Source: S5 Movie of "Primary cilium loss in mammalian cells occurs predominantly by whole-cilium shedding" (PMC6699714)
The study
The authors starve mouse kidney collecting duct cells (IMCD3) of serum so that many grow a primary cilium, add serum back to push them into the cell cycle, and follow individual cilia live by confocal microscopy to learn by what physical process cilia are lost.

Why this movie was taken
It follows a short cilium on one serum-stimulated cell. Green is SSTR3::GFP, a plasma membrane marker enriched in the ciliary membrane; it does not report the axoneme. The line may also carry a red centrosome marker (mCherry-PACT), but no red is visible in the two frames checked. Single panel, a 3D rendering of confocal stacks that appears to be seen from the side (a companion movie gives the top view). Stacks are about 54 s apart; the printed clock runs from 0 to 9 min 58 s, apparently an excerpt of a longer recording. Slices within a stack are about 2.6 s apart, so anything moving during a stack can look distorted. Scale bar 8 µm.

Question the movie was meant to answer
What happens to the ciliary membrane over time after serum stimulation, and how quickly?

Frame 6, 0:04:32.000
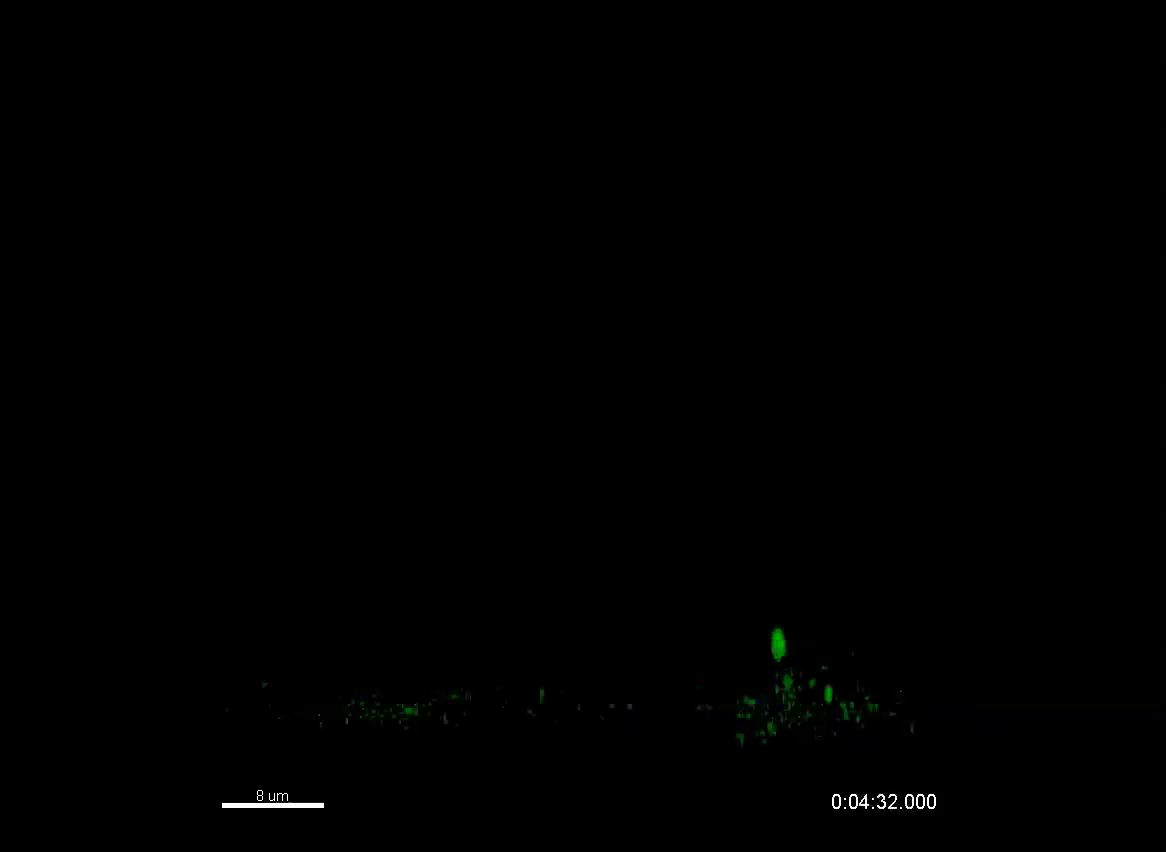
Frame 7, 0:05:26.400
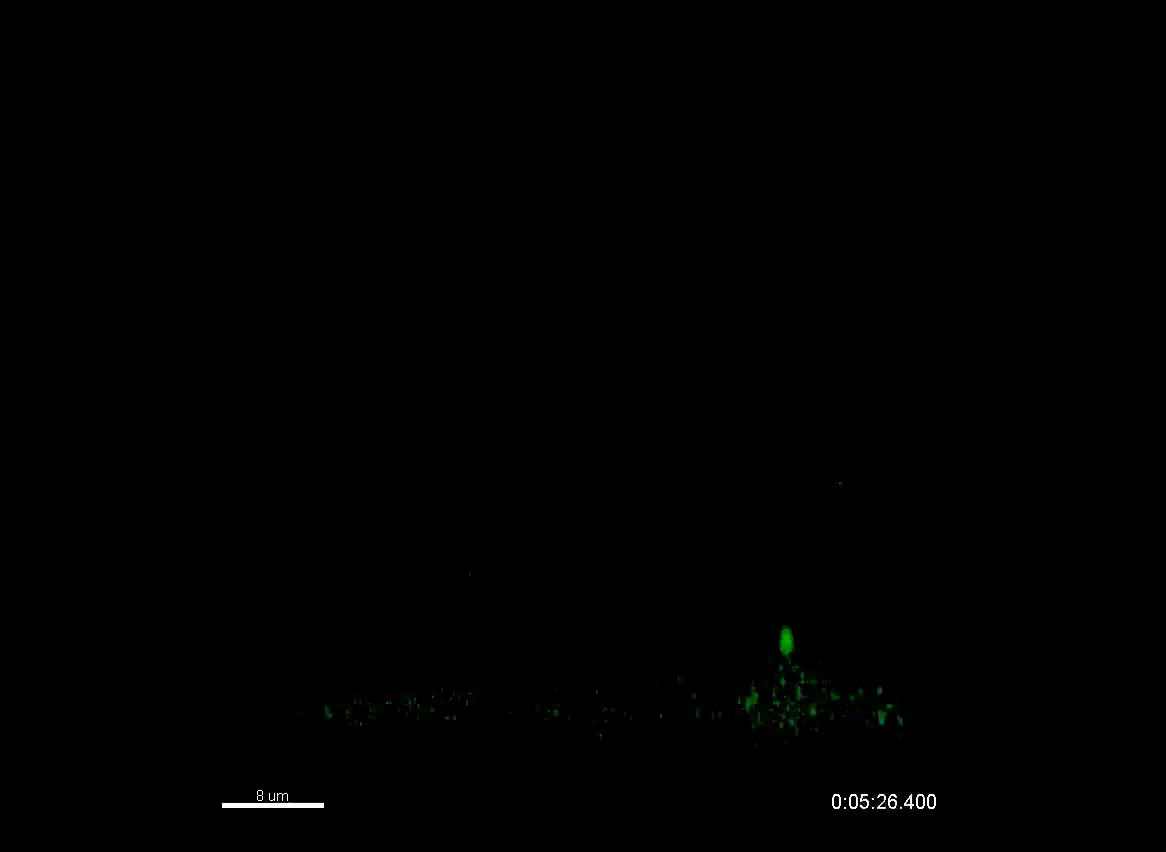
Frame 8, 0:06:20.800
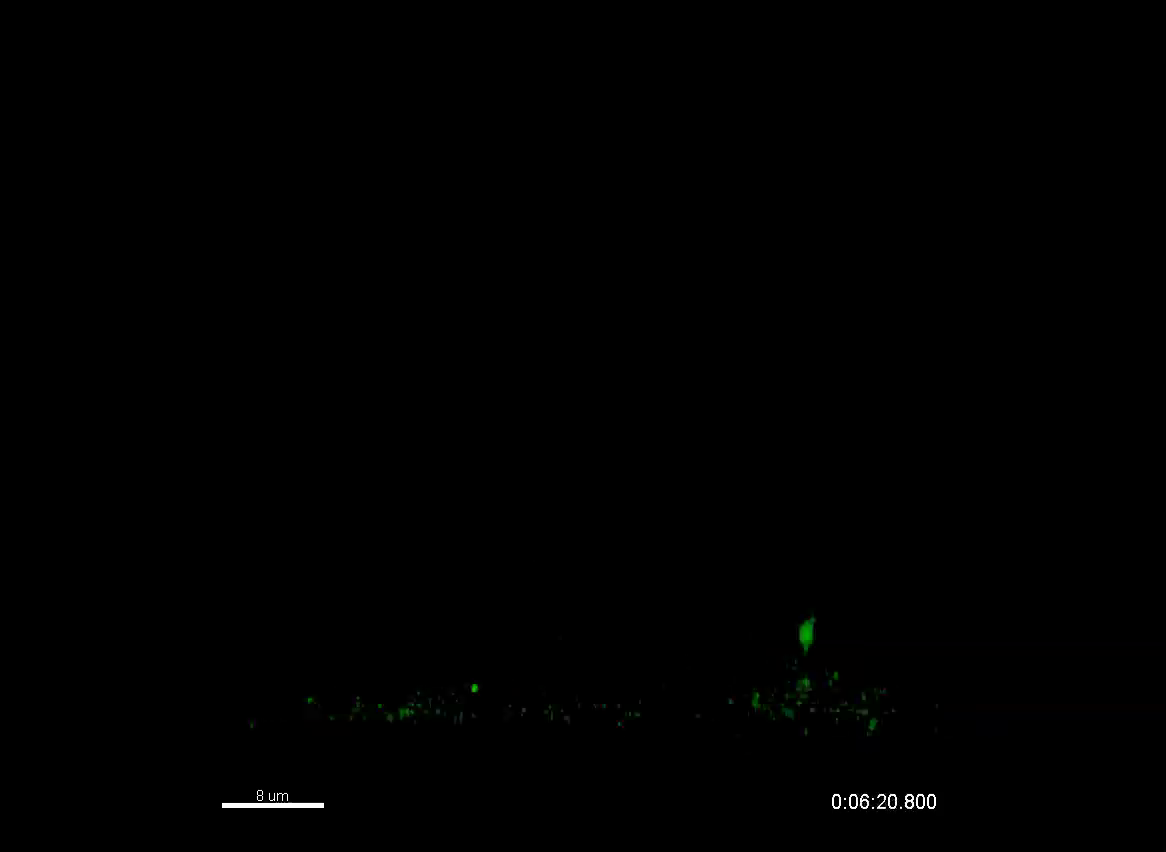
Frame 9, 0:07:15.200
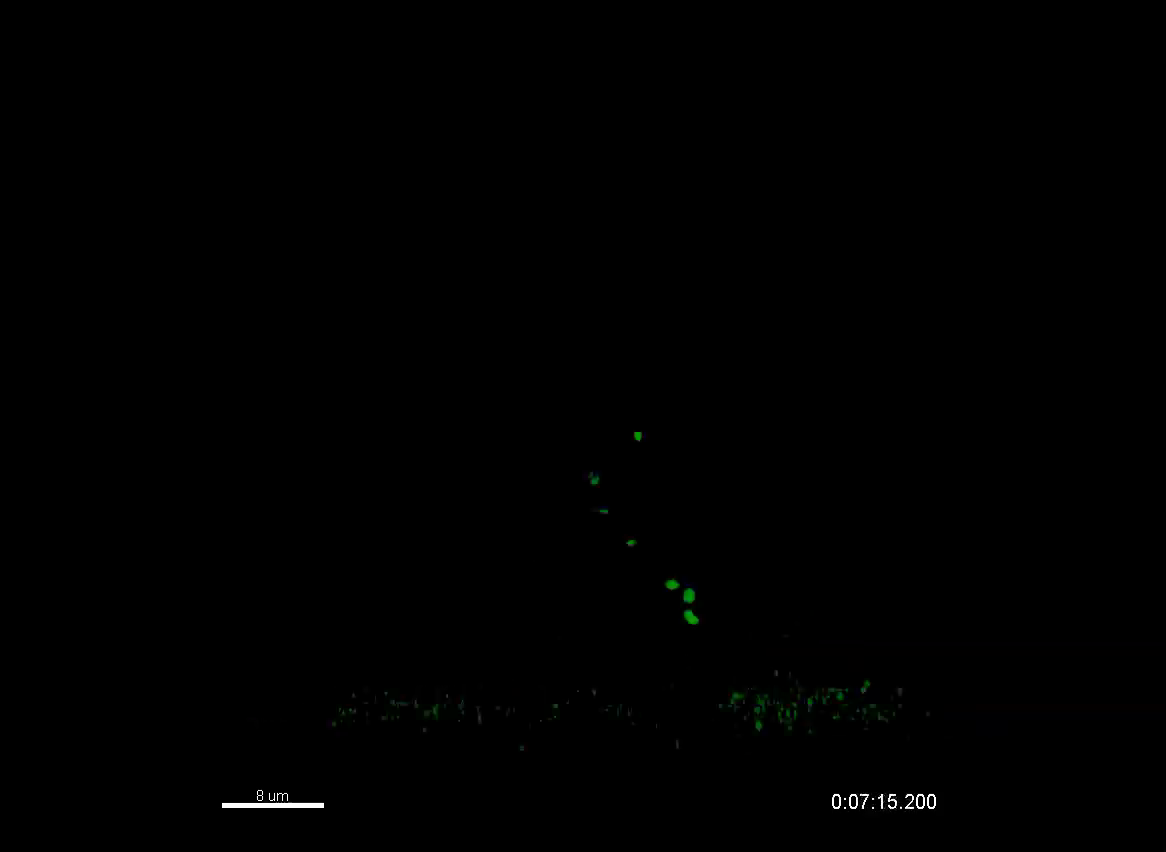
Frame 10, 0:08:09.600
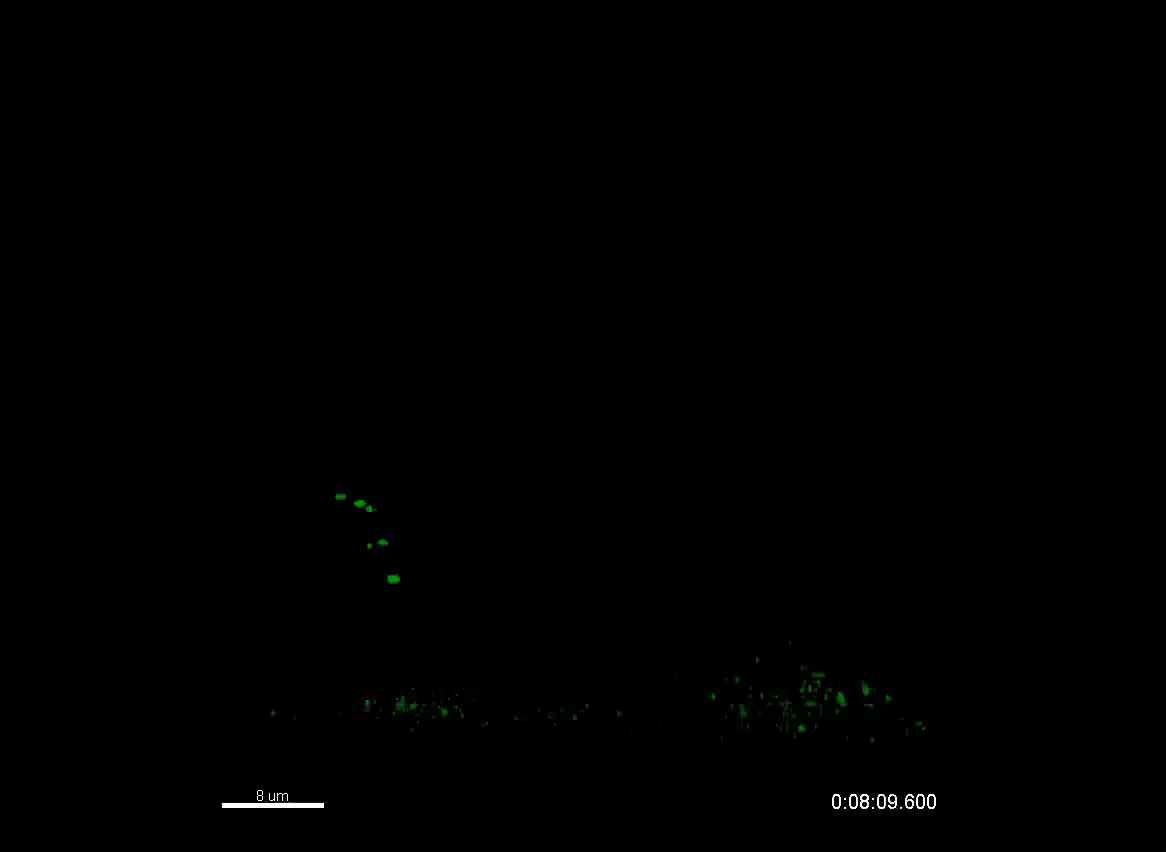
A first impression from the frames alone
The cell loses its whole visible ciliary membrane abruptly, into the medium, without prior shortening. Seen: the SSTR3::GFP-rich cilium keeps about the same length and brightness for over six minutes. It is gone one stack later, with bright labelled bodies floating nearby, no bright stump, and no matching gain in the cell's puncta. Established: cilia can be lost by resorption, by tip release or by severing near the base. Inference: abrupt shedding at or near the base fits best. A rendering that may be clipped could hide slow dimming, and a stump shorter than about one optical slice would be missed. The axoneme is unseen, and imaging light or flow rather than serum may have triggered the loss.

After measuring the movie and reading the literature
Cell abruptly sheds its whole visible cilium membrane
In one recorded event, a kidney cell's short antenna stays about the same size for over six minutes, then within a minute all its visible membrane is gone from the cell and bright material drifts away, which is the headline result of the source paper.

What could not be shown comes first. The movie has no axoneme marker and no matched unstimulated cell, so axoneme release, the severing mechanism and serum as the cause are untested here. My own test that the floating chain is one body sampled slice by slice failed: the apparent spacing depends on threshold, is missing in the next stack, and disagrees with the 0.5 um step in Methods. I withdraw it.

What is seen holds up. In one cell, the short cilium is present in 8 of 8 stacks, 2.2-3.0 um tall, with no saturated pixels and at most a mild, noisy decline in brightness. It is absent in 4 of 4 later stacks. Signal at its position falls from 43,054 to 443 in one interval. In that same stack a chain of bright bodies appears in the medium: signal there reaches 72.6k, against at most 10.4k in any earlier stack. The top view shows the same event. When I pasted the lowest 0.4 um of the cilium back into the empty frame, the measurement found it; the real frames gave nothing. A dimmer or sunken stump could still be missed. The lack of gain in cell puncta is too noisy to use.

Abrupt loss recurs in 2 of 2 other cells shown for it, S3 and S4, with red signal near the centrosome remaining. Neither shows comparable material in the medium afterwards, so visible release rests on 1 of 3 abrupt losses. S2 shrinks gradually. In starved S1 the main cilium persists, but a second cilium flickers and vanishes. It probably left the cropped volume, though I cannot prove that.

For this event, shedding of the whole visible membrane is the best reading (0.92). One moving body is likelier than real fragments (0.7, inferred). Axoneme loss is inferred from other experiments (0.7), and fixed cells with axonemes lacking membrane count against certainty.

None of this is new. The title states whole-cilium shedding, and the text describes this movie as a rare direct view of it and explains the fragmented look by motion during the scan. Fig 3A displays it. Fig 2 reports Instant or Combined loss in 84% of 69 events, and Fig 3 adds tubulin in shed material and recovered cilia. Later papers cite the result. The finding is real, rightly read and already published, so I score it low.

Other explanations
(1) Rapid resorption, 3%. For: puncta noise hides modest gain. Against: bright chain in the same stack.
(2) Real break-up into several vesicles while shedding, 25%, overlapping with the best explanation. For: separate spots, no reproducible slice lattice. Against: chain signal exceeds the cilium in frame 9 and spots co-migrate.
(3) Unrelated body passes while the cilium folds or leaves view, 4%. For: stray bodies precede loss. Against: the largest is 8.2k and the most medium signal before loss is 10.4k (14% of 72.6k); no folded cilium seen in four later stacks of either view.
(4) Severing that leaves a very short or sunken stump, 12%, overlapping. For: partial shedding in Fig 3B and fixed stubs under 1 um in Fig 1D. Against: the paste test.
(5) Membrane lost while the axoneme stays, up to 30%, overlapping. For: Fig 1E. Against: tubulin in shed fragments.
(6) Light or flow as trigger: open. Against: starved cultures stayed about 60% ciliated for 6 h, S1 main cilium persists. For or unclear: the second S1 cilium disappears between frames 80 and 90; it flickered and lost its red base first, so passing out of the cropped volume is likelier than shedding, but this is not resolved.

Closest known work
PMC6699714 (source, opened): same event, same reading, same artefact explanation. Left as new: nothing beyond my length, signal and stump measurements.
PMC7368097 (opened, passages): serum-induced deciliation delayed without polycystins, including mIMCD3; cites the source; scores presence of cilia in cultures, not single live release.
PMC7093003 (opened, passages): transition zone proteins control shedding in Paramecium; cites the source; different organism.
PMC8789910 (not opened; abstract opening only): ciliary fission on forced PIP2 synthesis.

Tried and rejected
Slice-lattice proof that the chain is one body: rejected after threshold, cell-layer and Methods checks. The rendered height from cells to chain top is about 24 um, more than about 21 slices of 0.5 um would cover, so view tilt, perspective or another step is unresolved. The lattice check in the left cell returned no value (too few puncta in some frames). Matching side and top views in 3D: abandoned, viewing geometry unknown. Puncta gain: too noisy. Red basal body in S5: no usable red.

